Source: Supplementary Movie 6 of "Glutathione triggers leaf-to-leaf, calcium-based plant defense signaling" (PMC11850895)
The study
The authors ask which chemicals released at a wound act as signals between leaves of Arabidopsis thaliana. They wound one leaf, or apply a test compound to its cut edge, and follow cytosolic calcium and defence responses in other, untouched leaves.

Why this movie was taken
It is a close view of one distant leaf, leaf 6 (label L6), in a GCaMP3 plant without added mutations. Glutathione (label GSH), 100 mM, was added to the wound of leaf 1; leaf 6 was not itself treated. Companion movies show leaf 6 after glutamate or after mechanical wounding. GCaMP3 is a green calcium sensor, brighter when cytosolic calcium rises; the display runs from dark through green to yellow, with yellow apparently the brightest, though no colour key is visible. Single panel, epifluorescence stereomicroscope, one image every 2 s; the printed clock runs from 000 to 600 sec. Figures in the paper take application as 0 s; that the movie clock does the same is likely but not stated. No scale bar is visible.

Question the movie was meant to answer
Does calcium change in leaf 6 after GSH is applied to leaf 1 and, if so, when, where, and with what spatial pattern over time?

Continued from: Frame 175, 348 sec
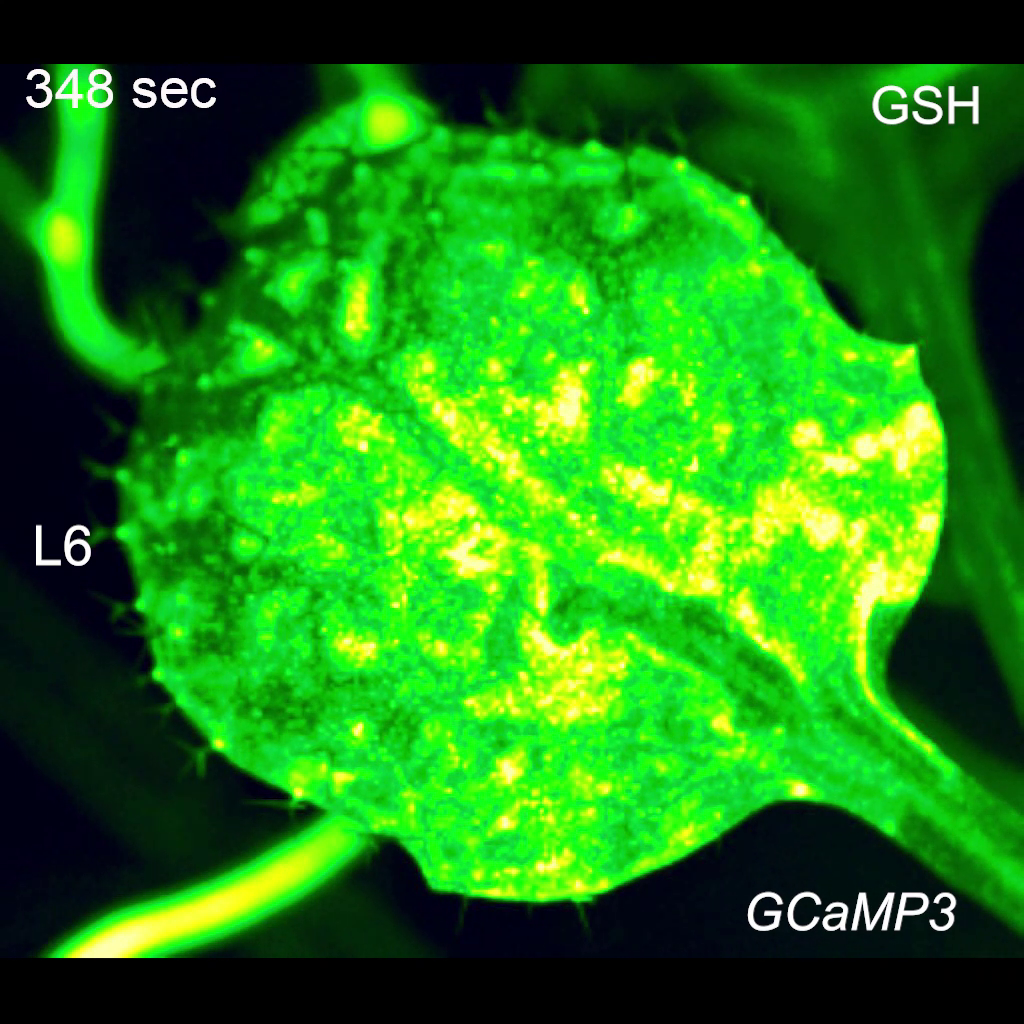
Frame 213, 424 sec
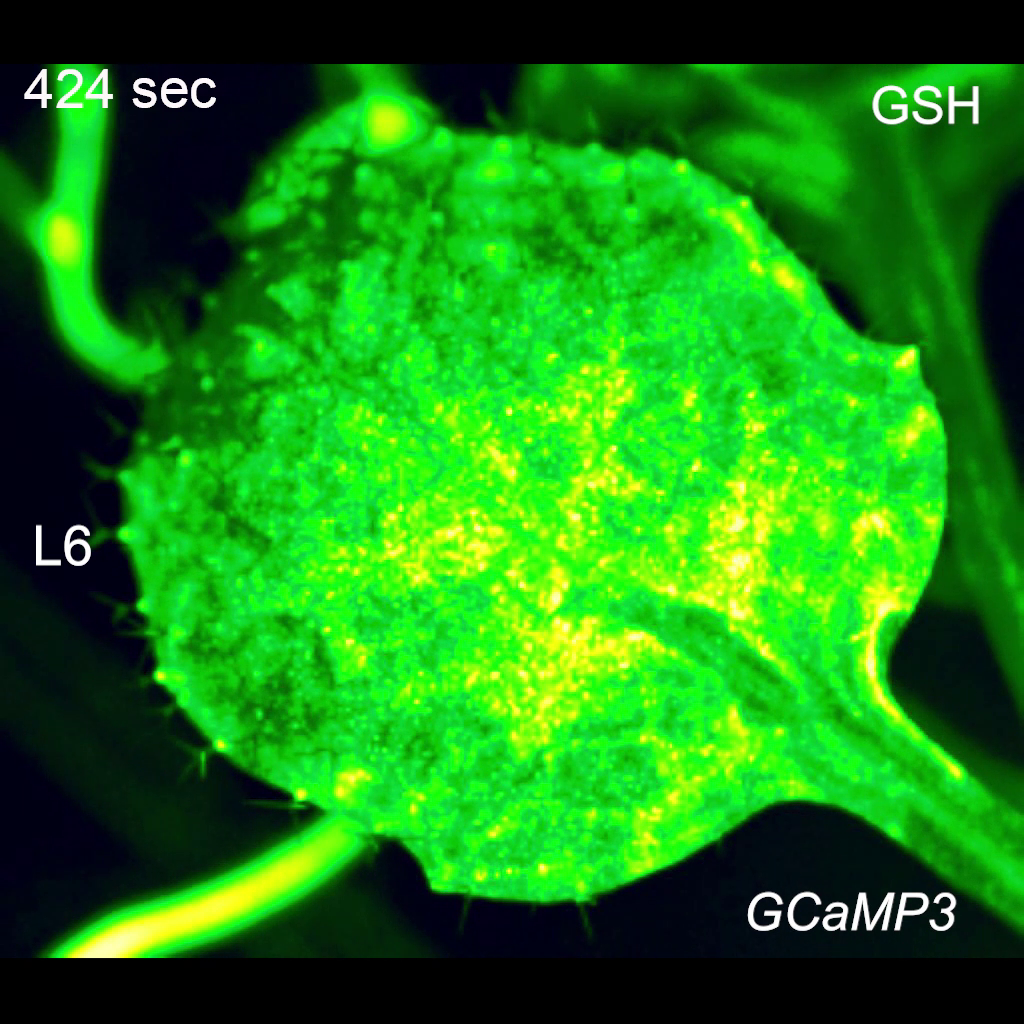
Leaf 6 is clearing its remaining mesophyll calcium slowly, and what remains no longer follows the veins. The tip is already low and changes little, so most of the loss now comes from the central and basal blade. The last-filled areole near the tip loses its GCaMP3 peak by about 386 s, and the bands flanking the midrib fade and break up by 424 s. A diffuse, finely speckled signal persists in the central and basal blade and now crosses the path of the tip-side midrib. This probably reflects cells recovering out of step, perhaps with late activity in epidermis over the vein, though fading contrast between tissues would look similar.

A few tissues are still being recruited. The quiet patch beside the midrib fills in, signal closes over part of the dim midrib toward the base, and the petiole-edge strip extends farther from the blade. A stretch of margin also brightens again from about 350 s, so early decline there was not final. These slow, local advances favour cell-to-cell relay or diffusion over fresh bulk xylem delivery.

A background leaf also brightens, from about 360 s, suggesting that leaves respond at different times.

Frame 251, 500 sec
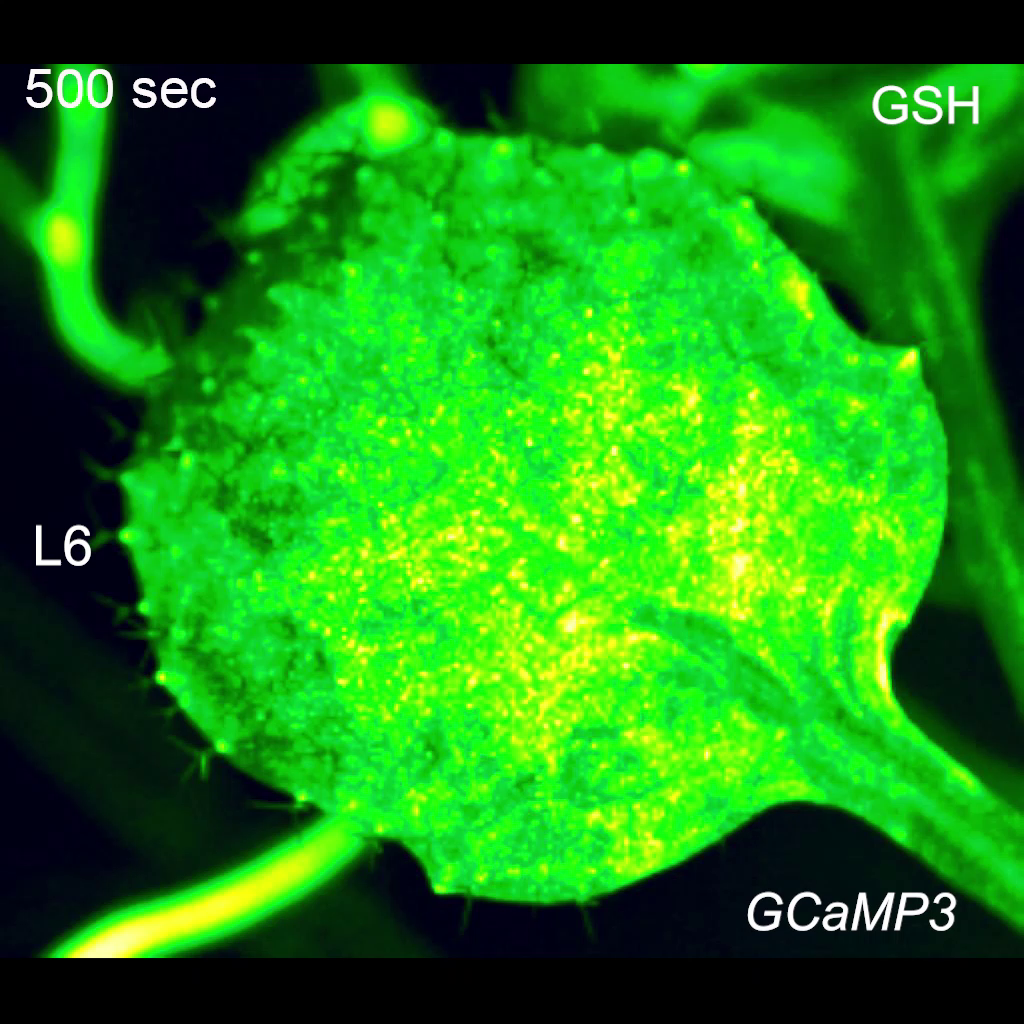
Leaf 6 stops clearing calcium and holds a broad, slowly changing elevation in its central and basal blade. From 424 to 500 s, GCaMP3 patches there spread into a fine, more even speckle that extends a little toward the tip, and the blade as a whole rises slightly. Neighbouring mesophyll or epidermal cells may be reactivating out of step, or slow calcium entry may be nearly balancing removal by pumps; lingering apoplastic ligand could sustain either. Single cells are not resolved well enough to tell.

The clearest new response is at the notch where the basal margin meets the petiole. Signal there advances outward to the very edge and intensifies strongly by about 460 to 500 s, while the petiole-edge strip farther from the blade and the spots along the upper margin fade. These opposite changes make a general gain in brightness unlikely, and suggest a slow local wave still reaching its last cells more than six minutes after the veins first responded.

The basal midrib remains a dim, narrowing strip as signal closes in from its flanks, while a leaf-margin tooth stays bright, possibly at its hydathode. The background leaf keeps brightening, supporting separate timing between leaves.

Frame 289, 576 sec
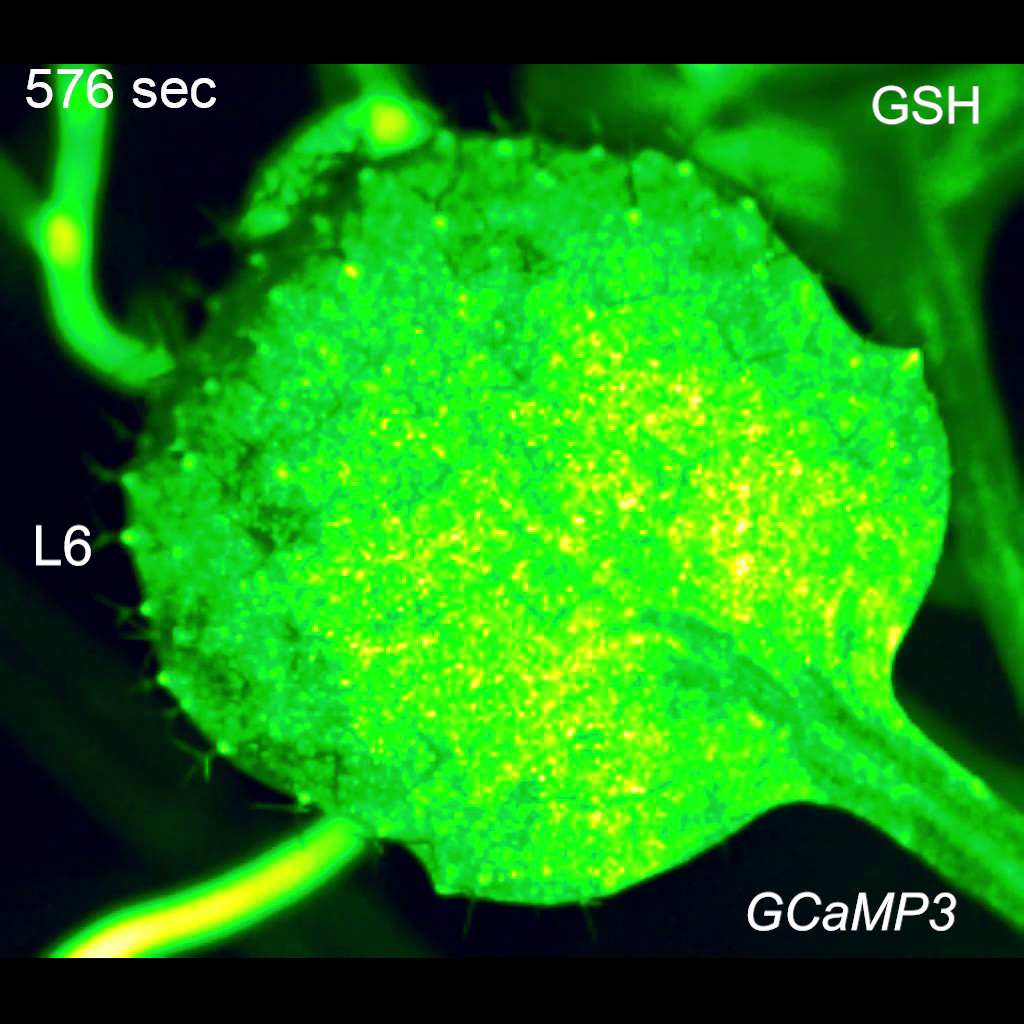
Leaf 6 holds its mesophyll calcium above rest while the last well-defined local responses end. From 500 to 576 s, GCaMP3 fades steadily in the two bright patches along the upper margin and in the strip where the basal margin meets the petiole. These late-recruited cells are probably completing the same transient as the others, with pumps and exchangers outpacing entry.

The central and basal blade shows no net decline. Its patches merge into a more even speckle, and dim areas in the lower half and toward the upper margin partly fill, while the basal midrib lags behind. With no advancing front, small asynchronous rises among neighbouring cells, or a new balance of entry and removal, fit better than another vein-delivered wave. Decline elsewhere argues against a general drift in brightness.

A few points on the inner blade, probably trichome bases, stand out more. The background leaf now dims, so its rise was also transient. Leaf 6 has not returned to rest nearly ten minutes into the movie.

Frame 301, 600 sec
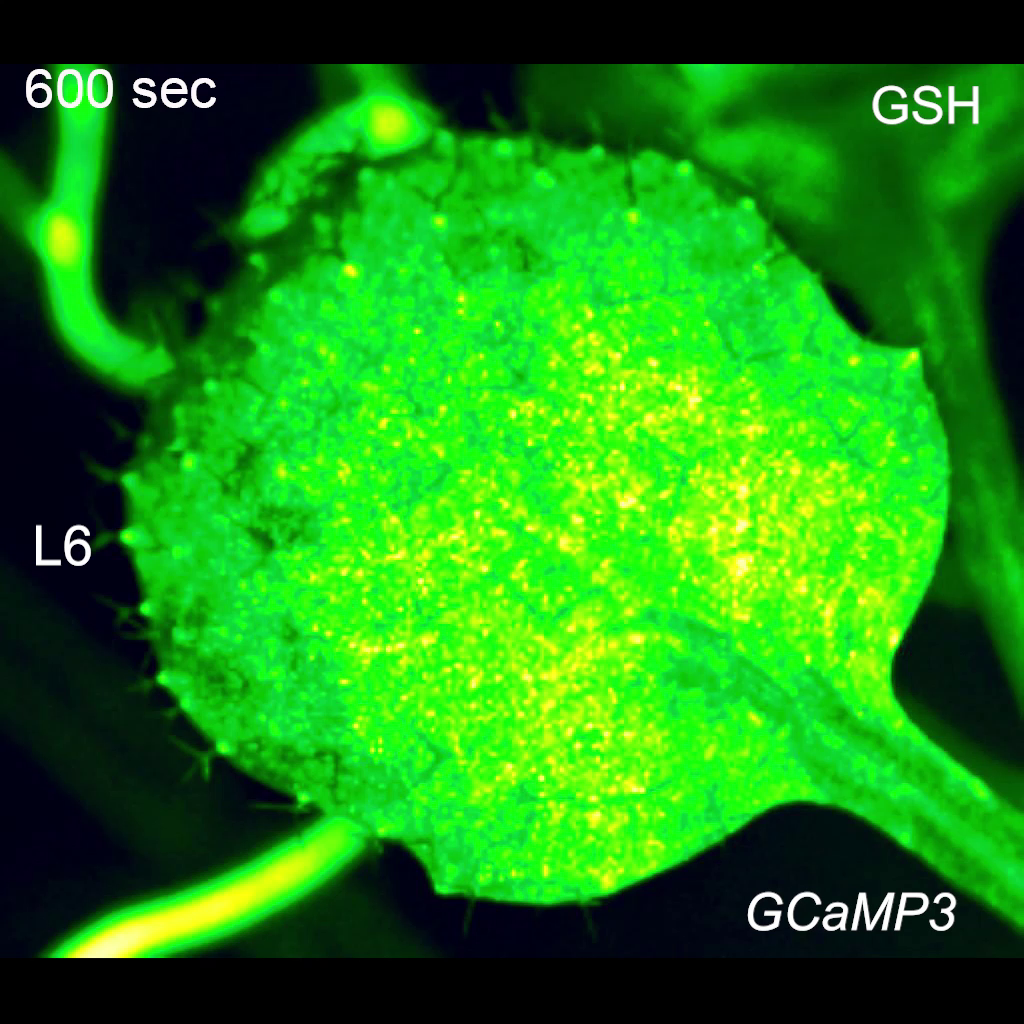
Leaf 6 holds its raised mesophyll calcium almost unchanged to the end of the movie. From 576 to 600 s the bright GCaMP3 speckles in the central and basal blade keep nearly the same places and strengths, while the basal midrib stays lower. Such stability weakens my suggestion of small asynchronous rises, at least on this timescale. Slow calcium entry balanced by pumps and exchangers fits better, although fixed differences in sensor amount or tissue structure could shape the speckle. Only the upper margin and background leaf dim slightly, continuing their recovery.

Overall, glutathione, probably added to leaf 1 at about 50 s, was followed by calcium rising in outer leaf 6 veins from about 88 s, then toward the midrib and into the mesophyll, with a plateau outlasting the vein response. Companion rosettes given glutathione strengthen the case for a systemic signal: untreated wild-type leaves also start at the rim, glr3.3 leaves show little but a slow, weak rise, and glr3.6 leaves still respond strongly. None of this shows whether glutathione itself, a breakdown product such as glutamate, or a secondary signal reached leaf 6. A solvent-only drop, with the same jolt, is the missing control.

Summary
Leaf 6 responds to a signal from distant leaf 1 by raising cytosolic calcium first in outer veins, then toward the midrib and into the mesophyll between veins. GCaMP3 stays low through 56 s, rises in a side vein near the margin at about 88 s, and by 104 s is raised in about 14% of the tissue farthest from the midrib but only 2% beside it. Veins join into a network by 128 s. From about 150 s calcium spreads into the areoles. Side veins peak at about 150 to 165 s and then decline, fastest toward the tip, so by 272 s the pattern has reversed to bright mesophyll around dim veins. The last areole centres fill inward by about 336 s. Tissue over the basal midrib and at the notch beside the petiole responds last, at about 420 to 500 s. From about 424 to 600 s, central and basal tissue holds a raised, speckled plateau.

Rapid delivery through xylem, followed by slower ligand diffusion or cell-to-cell relay, would explain the vein-to-mesophyll order; in other work, bulk flow and apoplastic diffusion of amino acids that open GLR3.3 account for similar waves (PMC9586480). This movie shows none of these molecules.

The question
Yes: calcium changes in untreated leaf 6 after GSH is added to leaf 1. Leaf 6 is quiet at 000–056 s, responds from about 88 s, spreads from outer veins toward the midrib by 150 s and into mesophyll by 196 s, is mesophyll-dominated at 272 s and remains above rest at 600 s. The clock's zero is probably not the application: a tool passes at 54 s, and in the companion whole-rosette movie GSH is pipetted at about 50 s, so the delay is probably 35 to 40 s. The margin-toward-midrib order recurs in leaves of that rosette, whereas in the glutamate companion veins near the petiole lead. In companion rosettes given GSH, *glr3.3* leaves respond only weakly and late while *glr3.6* leaves respond strongly, so GLR3.3 is probably needed. With the leaf jolted at 48–56 s and no solvent-only control here, this movie alone cannot assign the response to GSH or show what travelled.

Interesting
1. Outer veins lead and the midrib lags, its tip side responding before its base. Finer outer veins may unload or sense the signal first, or midrib cells may respond weakly. The glutamate companion argues against thick tissue simply hiding the midrib. I am confident of the order, unsure of the cause. Labelled GSH with GCaMP, and cell-type-specific GLR3.3 rescue, would test this.

2. Areole centres rise after their bordering veins dim (272–336 s). Mesophyll may relay the signal, or ligand may linger in the apoplast. In other work, wound-triggered waves did not need RBOHD or open plasmodesmata (PMC9586480), which favours diffusion. The order is clear, the mechanism is not. Imaging an apoplastic glutamate sensor with GCaMP could separate them.

3. A patch of cells beside the midrib is active at 000 sec and brightens well before any vein responds, so it is a local rise, not part of the systemic wave. A disturbed trichome is one guess, since trichome touch starts local calcium waves in other work (PMC8904797). Imaging untreated leaves for longer before application would show how common such patches are.

4. Central and basal blade stays elevated while the tip recovers. Younger basal tissue may clear calcium more slowly or receive longer stimulation. The plateau is clear, but sensor amount could shape its map. Ratiometric imaging for longer, and in calcium-pump mutants, would help.

